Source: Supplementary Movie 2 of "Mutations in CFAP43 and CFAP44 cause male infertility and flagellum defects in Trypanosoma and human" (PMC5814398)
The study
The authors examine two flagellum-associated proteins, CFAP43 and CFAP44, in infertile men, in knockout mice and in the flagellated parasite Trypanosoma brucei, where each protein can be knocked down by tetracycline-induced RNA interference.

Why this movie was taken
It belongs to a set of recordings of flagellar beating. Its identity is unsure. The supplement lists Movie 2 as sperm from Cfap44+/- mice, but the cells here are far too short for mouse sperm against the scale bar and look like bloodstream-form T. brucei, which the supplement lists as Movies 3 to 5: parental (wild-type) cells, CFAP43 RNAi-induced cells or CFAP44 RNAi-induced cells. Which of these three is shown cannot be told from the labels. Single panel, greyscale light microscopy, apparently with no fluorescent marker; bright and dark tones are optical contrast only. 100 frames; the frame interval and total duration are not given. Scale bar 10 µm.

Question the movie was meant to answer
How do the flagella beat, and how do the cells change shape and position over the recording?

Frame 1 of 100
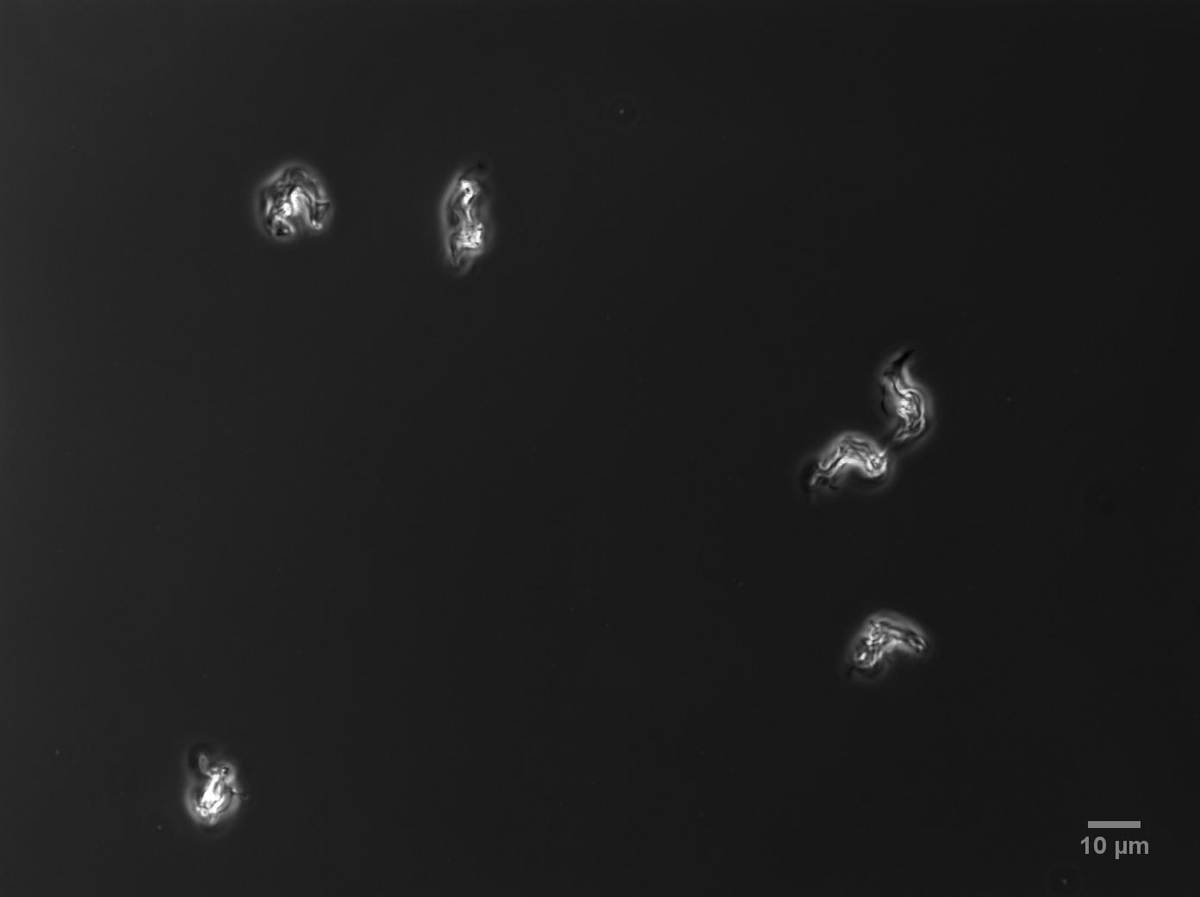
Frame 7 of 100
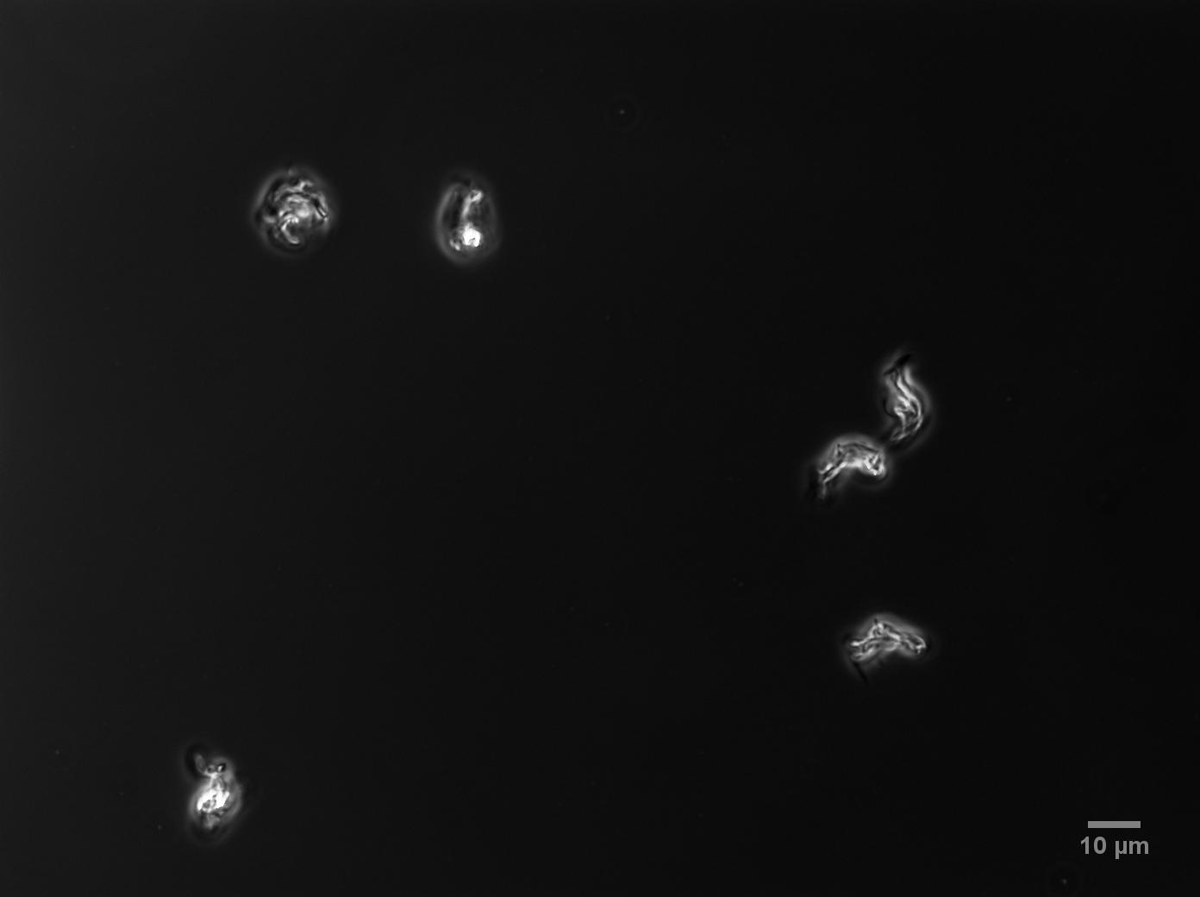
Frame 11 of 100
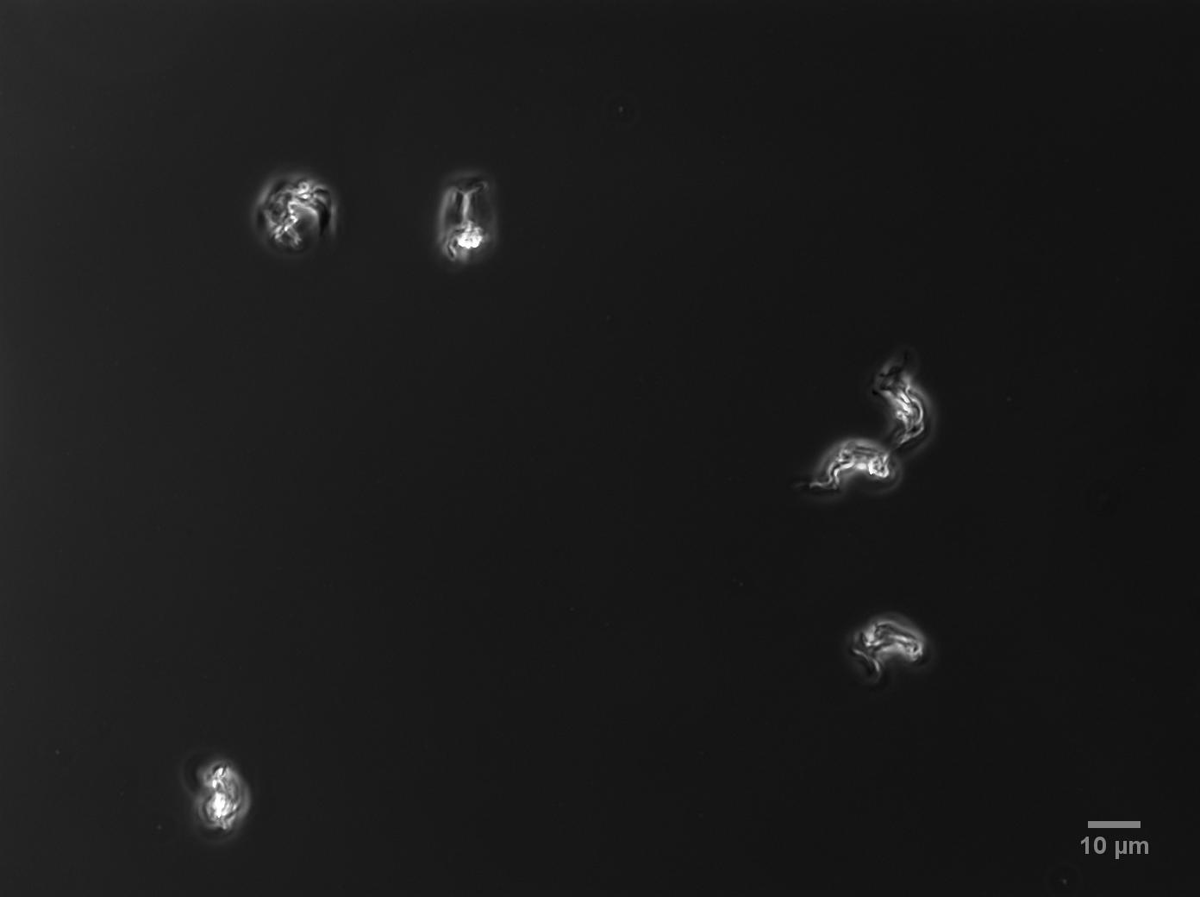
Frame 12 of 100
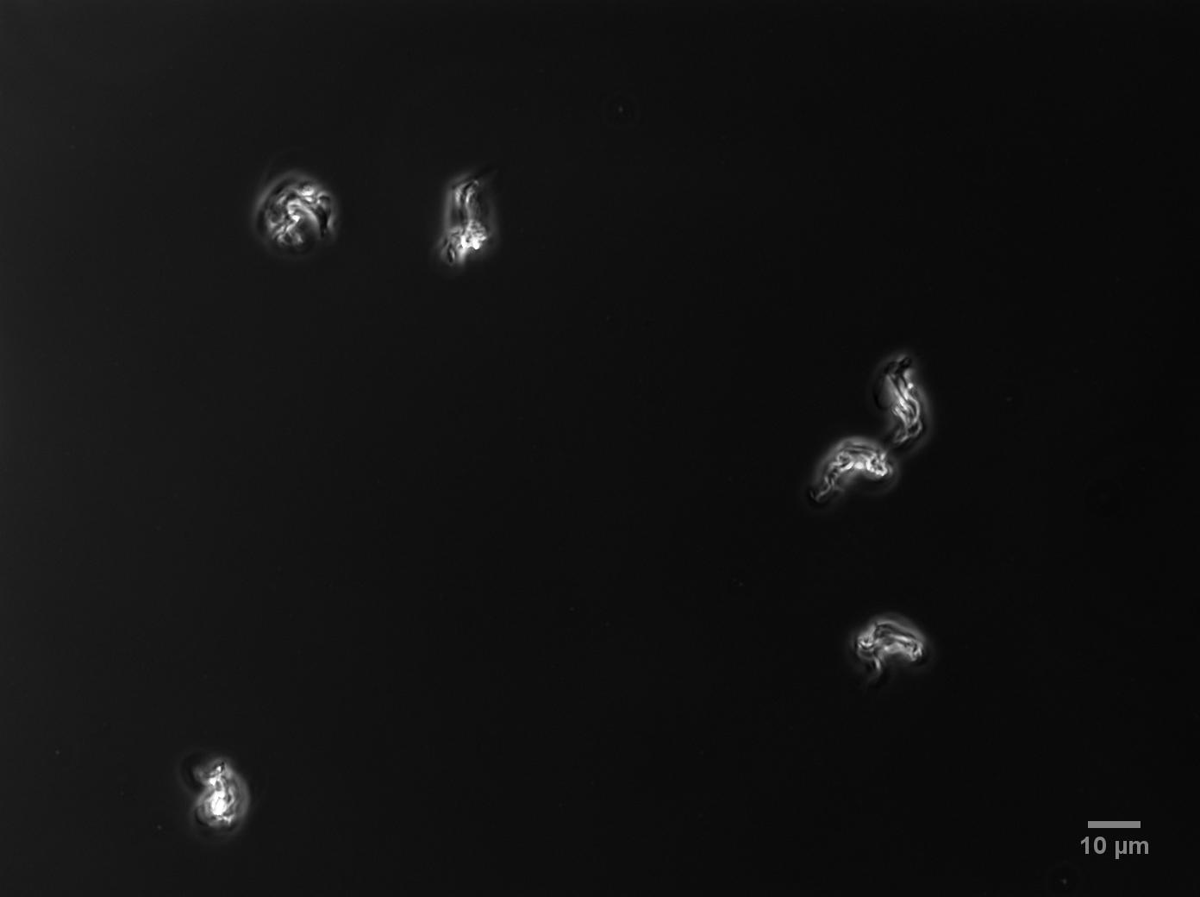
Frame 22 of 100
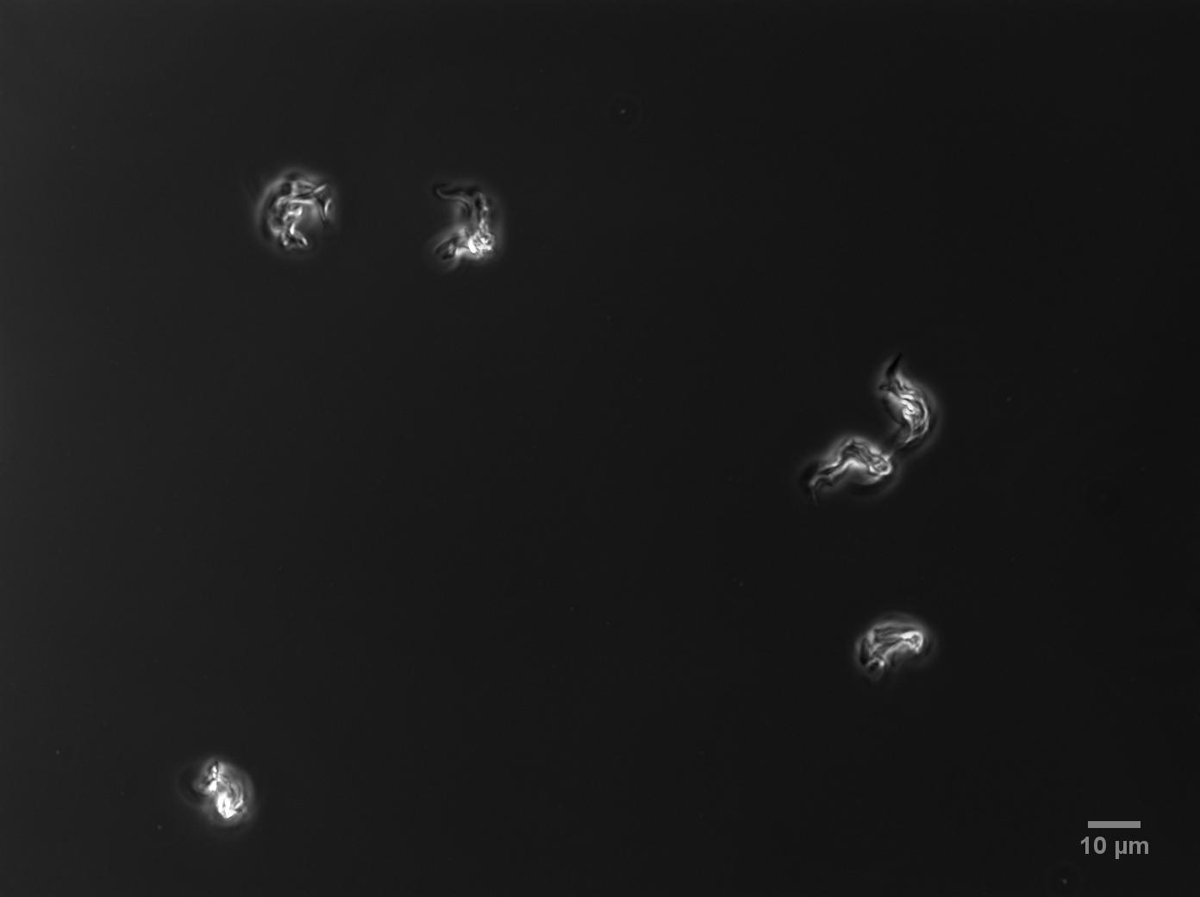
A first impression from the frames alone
Three separate cells turn slowly in the same sense in the image plane without swimming away. Seen: the thick rim of the ring-like cell starts along its top (gap facing down, about frame 1), lies on its left by about 34-43, at lower left by about 57-66, and along the bottom by about 83-100, when its two bright ends face up. That is roughly a half turn counterclockwise as displayed. The compact cell's long axis goes from near vertical (1) through leaning left (22-46) to horizontal (about 75-83), then past it (94-100). The arched cell goes from near horizontal (about 15) through oblique (62-85) to near vertical (96-100). Both are also counterclockwise. My notes treated these as repeated coiling and uncoiling. The axis of the joined pair barely turns, so the stage and image are not rotating. Inference: irregular-looking beats may leave a steady residual torque, because flagellum and body are chiral and a nearby glass surface turns that chirality into in-plane spinning, even when net thrust is almost nil. The drift of these cells is only a few micrometres across a field of well over 100 µm, so the shear it implies looks far too small to turn cells this much. Three cells is a small number, and curled bodies have ambiguous axes, so a shared sense by chance is possible (one in four for three random turns).

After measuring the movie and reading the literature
Crippled trypanosomes slowly tumble without swimming away
Misshapen parasites, probably with several flagella, beat but barely move; two of the six in this movie turn clearly the same way in the picture, while the others rock, re-bend or stay put, and in the companion movie one of six turns strongly the opposite way.

The tests that would establish a cause (wall height, dead cells, frame interval, confirmed genotype) cannot be run on this material. What can be said is descriptive.

The movie shows six bulky trypanosomes that beat but go almost nowhere. It is probably one of the two RNAi lines: two other files are sperm, one shows slender fast-changing trypanosomes, and a companion shows similarly bulky cells. Which gene was knocked down cannot be told.

The claim was that three cells turn slowly counterclockwise. Measured by body axis and rotational registration, with a synthetic 84° turn recovered as 83°, two of six cells do so persistently. The compact cell turns about 120°, matched at correlation 0.96 after rotation, its appendage sweeping from above, to the left, to below. The ring cell steps counterclockwise in all seven intervals, about 115° in sum, but estimates range widely and its late image fits a mirrored early image equally well, so its shape or viewing side changed too.

The third named cell is marginal. The arched cell first turns 19° clockwise, stays flat, and gains its net 49° mostly in the last quarter. Its arch opens downward early and leftward late, whereas a rigid counterclockwise turn would open it rightward. A fourth cell, not listed by the first reader, swings 32° clockwise and back as its bend changes sides. The joined pair barely turns, which excludes image rotation. Drift is 2-5 µm, and its in-plane gradient would give only a few degrees.

In the companion movie one of six cells turns clearly counterclockwise, one strongly clockwise while going end-on, one is ambiguous and three change little. Its clockwise cell meets, once, the first reader's condition for refutation. Against my reading, net registration sign is counterclockwise in 11 of the 12 cells (9 of 12 by axis), many at noise level; a weak bias is possible. Mirrored registration did not prove rolling.

The likeliest account, inferred, is that misshapen cells tumble because their beating is poorly coordinated, each with its own residual torque. The handed wall torque is untested. The paper reports abnormal beating and multiflagellated cells, and Fig. 8 plots no motility. The nearest known work says trypanosomes with dynein-regulator mutations tumble rather continuously; tumbling cells lock into a curve and reorient; bloodstream trypanin knockdown makes multiflagellated masses. What remains new is small: slow turning in two of six cells, and signs that the movie labels are shuffled.

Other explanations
1. Handed in-plane torque near a glass surface (the first reader's idea), about 15%. For: 2 of 6 cells clearly CCW, weak CCW majority in both movies. Against: 1 strongly CW cell in MOESM6; CW phases in the arched and upper cells; the arched cell's bend side does not fit a rigid CCW turn. Not testable here: a wall on the other side could make a CW cell, but height is unknown.
2. Passive turning by flow, about 10%. For: all 6 cells drift rightward, and vertical drift varies from +12 px at the top to -18 px at the bottom. Against: that is about 30 px over 575 px, a few degrees at most, not 120°; the pair barely turns. Vertical shear cannot be measured.
3. Re-bending that only looks like a turn, about 5% as the main cause. Against for the compact cell: correlation 0.96 after rotation. Likely contributes in the ring and arched cells.
4. Stage or image rotation: rejected, since the pair stays at 0 to +5° by registration. Frame-to-frame brightness flicker does not give orientation.

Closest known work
Nearest: PMC9536576 (passages opened): trypanosomes with N-DRC mutations tumble rather continuously; LC2-knockdown cells mostly tumble or swim short distances between tumbles with a vigorous beat. Same: beating and reorienting with little directed travel. Differs: other genes; its trap rotation is caused by the trap.
PMC6737910 (passages opened): in tumbling T. brucei the proximal flagellum locks the cell in a curve while the distal part beats and reorients it. Differs: not knockdown, not multiflagellated.
PMC1579245 (passages opened): bloodstream trypanin knockdown gives multiflagellated masses that fail cytokinesis; no turning sense in the passages found.
PMC5308837 and PMC12136433 (passages opened): chiral shape and long-axis rotation while swimming, not in-plane turning of stalled cells.
PMC6208767 (listing only): Fap43 and Fap44 are needed for proper ciliary beating.
Left as new: only the descriptive detail of slow turning in 2 of 6 cells of this probable knockdown movie, with an unproven weak CCW majority.

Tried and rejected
Moment axis alone: unreliable for ring-like cells (anisotropy down to 0.05), so checked with polar registration at four lags and direct versus mirrored registration. Mirrored registration as proof of a roll: failed to decide, since in the arched and upper cells direct and mirrored scores are close (arched first to last 0.94 and 0.94; upper 0.88 and 0.87) and some best angles jump by about 160°; the roll reading rests only on visible bend side. MOESM6 cell d registers poorly (0.75-0.88) and its 12-frame steps have mixed sign; its CW sense rests on the axis and short-lag polar estimates. First crops of two cells missed them and were redone. Parental cells were inspected by eye only.

